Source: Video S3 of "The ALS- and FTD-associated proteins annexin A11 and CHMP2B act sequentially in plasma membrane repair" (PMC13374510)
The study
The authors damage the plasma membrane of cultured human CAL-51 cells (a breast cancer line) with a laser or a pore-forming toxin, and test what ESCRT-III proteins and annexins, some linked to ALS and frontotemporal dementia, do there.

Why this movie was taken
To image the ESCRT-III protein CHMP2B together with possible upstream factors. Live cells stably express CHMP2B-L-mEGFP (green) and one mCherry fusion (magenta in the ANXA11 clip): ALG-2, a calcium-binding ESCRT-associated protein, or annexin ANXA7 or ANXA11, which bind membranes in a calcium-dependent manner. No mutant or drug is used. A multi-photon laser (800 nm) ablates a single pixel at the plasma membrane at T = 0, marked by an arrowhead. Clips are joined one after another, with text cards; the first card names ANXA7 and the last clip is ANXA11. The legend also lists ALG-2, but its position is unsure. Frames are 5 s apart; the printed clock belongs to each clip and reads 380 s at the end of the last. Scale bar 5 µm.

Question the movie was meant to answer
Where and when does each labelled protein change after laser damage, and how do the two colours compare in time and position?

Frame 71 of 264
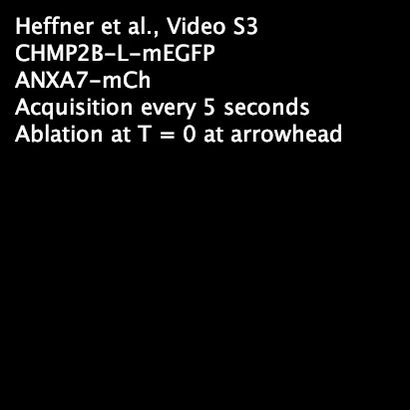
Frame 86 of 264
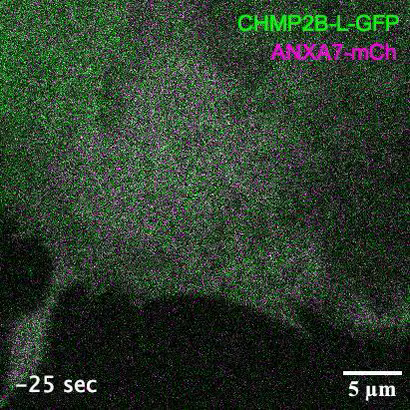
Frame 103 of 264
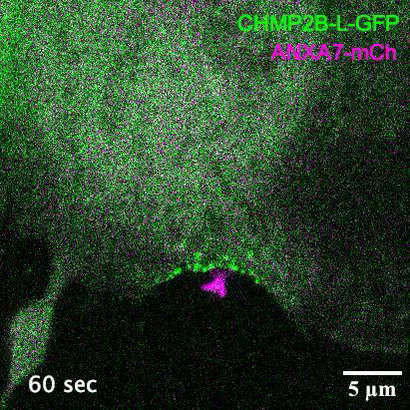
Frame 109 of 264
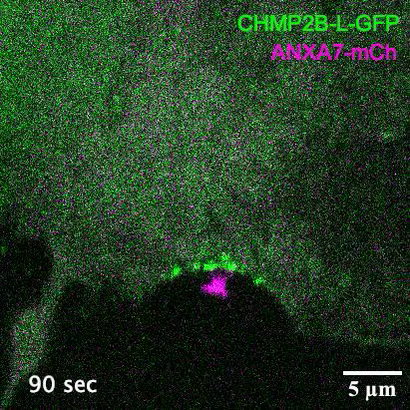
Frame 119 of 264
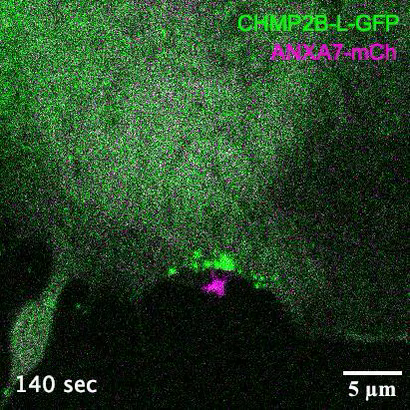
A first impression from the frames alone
The CHMP2B shell closes on the wound by serial assembly and loss rather than by transport. Recorded in the earlier notes (this clip is not on the sheets): CHMP2B puncta appear by 25 s in a deep shell, whose front moves from 6–7 µm at 50 s to 2–3 µm by 110 s while individual puncta largely stay put. Inference: a moving front made of stationary puncta means local nucleation nearer the wound and disassembly behind it, so each site has only a short permissive window. These puncta are more discrete than the deep band in the ANXA11 cell, so they may be a separate phenomenon, such as ESCRT-III on endomembranes damaged or calcium-loaded near the wound.

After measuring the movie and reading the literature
Repair wave moves inward; its dots stay put
In one laser-wounded cell, a repair protein forms a band that closes on the wound at about 0.1 micrometre per second, yet the dots that make up the band hardly move, so the band seems to advance by new dots appearing nearer the wound while older ones fade.

What cannot be tested here comes first: there are no z-stacks, no faster sampling, and no VPS4 block in a comparable wave, and the graded wave is clear in one cell.

In that cell ALG-2 gathers near the wound almost at once, while CHMP2B first appears far away. By 25 s fine CHMP2B dots lie in a band about 6-9 um deep. The band then closes: half-rise comes at 40 s at 6-7 um, 60 s at 4-5 um, 85 s at 2-3 um and 105 s at 1-2 um. In 7 of 7 sectors the front moves inward, at 74-139 nm/s.

The dots do not move with it. Correlating frames along the radius gives a best shift of 0-0.09 um over 5-15 s, where transport would give 0.4-1.2 um. With strict linking 0 of 95 tracked dots move inward faster than 40 nm/s; with loose linking 3.2% of 93 do. Simulated moving dots were recognised as moving, though the fastest were under-read. Kymographs show level streaks within a sloping band. Pre-damage frames lack the correlation.

So the first reader's observation holds, and local assembly and loss is the best account between 8 and 2 um. The rest is weaker. Births of tracked dots follow radius only loosely. The rings show a second small rise near 150-180 s, which a single short window does not predict. Nearest the wound, dots merge and real gathering is possible. The cause of fading is not shown: turnover depends on VPS4 in the paper, yet INT5 and R235Q, which fail in turnover, also narrow. Endomembranes are untested, and a surface crossing the focal plane is not excluded.

Elsewhere, dots are stationary in 5 of 6 other clips tracked. Graded outer-to-inner order is seen in only 1 of 9 other clips, R235Q, over a shorter range; two more are late only at the centre, and the rest are flat, mixed or uninformative.

The paper already reports the wave, which 'traveled progressively toward the site of ablation', in a 'stellate wave-form pattern'; Figure 3B shows this cell. I could not view the S3A image or its video. In the parts read, no one tracked the dots. The addition is narrow: in this cell the wave is a moving zone of assembly over fixed sites, with ALG-2 present tens of seconds before CHMP2B near the wound. The searches found no paper that shows this.

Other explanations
1) Dots or membrane carried inward. For: final signal gathers at a point and the edge retracts; INT5 and R235Q bands narrow although turnover fails. Against: no inward shift at 2-8 um; recruitment is insensitive to cytochalasin D in the paper. 0.08 for the wave; about 0.5 for the last 2 um.
2) A membrane sheet or curved surface crossing the focal plane. For: single plane, fluctuating focus. Against: pre-existing ALG-2 spots stay in place and visible; 7 of 7 sectors agree. A tilting sheet crossing fixed dots is not excluded. 0.12.
3) ESCRT-III on endomembranes rather than plasma membrane. For: deep, discrete dots. Against: the paper saw no lysosome relocalisation. No membrane marker in this clip, so untested. 0.25; compatible with local assembly.
4) An effect of ALG-2-mCh expression. For: the graded closure is clearest here. Against: distant dots also in S4 control without ALG-2; the paper describes a wave with PLCd1-PH. 0.12.
5) Codec noise or bleed. Against: pre-damage correlation about 0.05. Bleed does spoil colocalisation. 0.02.

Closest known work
PMC13374510 (source; opened) is the nearest: same wave and narrowing. Left as new: the dots' lack of motion, the front speed and the radial order against ALG-2.
PMC13762749 (opened, passages): C. elegans epidermis, VPS-32 focal and transient at small wounds, a dynamic hours-long assembly round large wounds, with FRAP exchange; differs in organism and time scale, and the passages read describe no inward wave of fixed dots.
PMC13486606 (opened, passages): ANXA11/sorcin, then ALIX, then CHMP4B at laser wounds in U2-OS; times at the lesion, not radial order.
PMC6491720, PMC10907313, PMC9436306 (abstracts only): ANXA7/ALG-2 recruit ESCRT-III; ALG-2 binds membrane with calcium.
Closing Rho/Cdc42 zones in frog oocyte wounds are recalled only; searches 26 and 30 did not return them.

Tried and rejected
Colocalisation of CHMP2B dots with ALG-2 looked strong, but pre-damage green maxima also carry red (red/green 0.48-0.54 before, 0.74-0.78 after), so it is not used. Front speed from births of tracked dots was weak (r -0.29, -0.24). Front fits in S4 control failed and in S4 siRNA were loose. S2 correlation was 0.95 before and after damage and its ring order was not outer-first. S1 wild type has many bright dots already and was not scored. Trailing-edge clearance in turnover-deficient clips was mixed: INT5 kept signal at 5-7 um (0.98 at end) but not at 3.5-5 um; R235Q and dLCD cleared at 3.5-5 um.

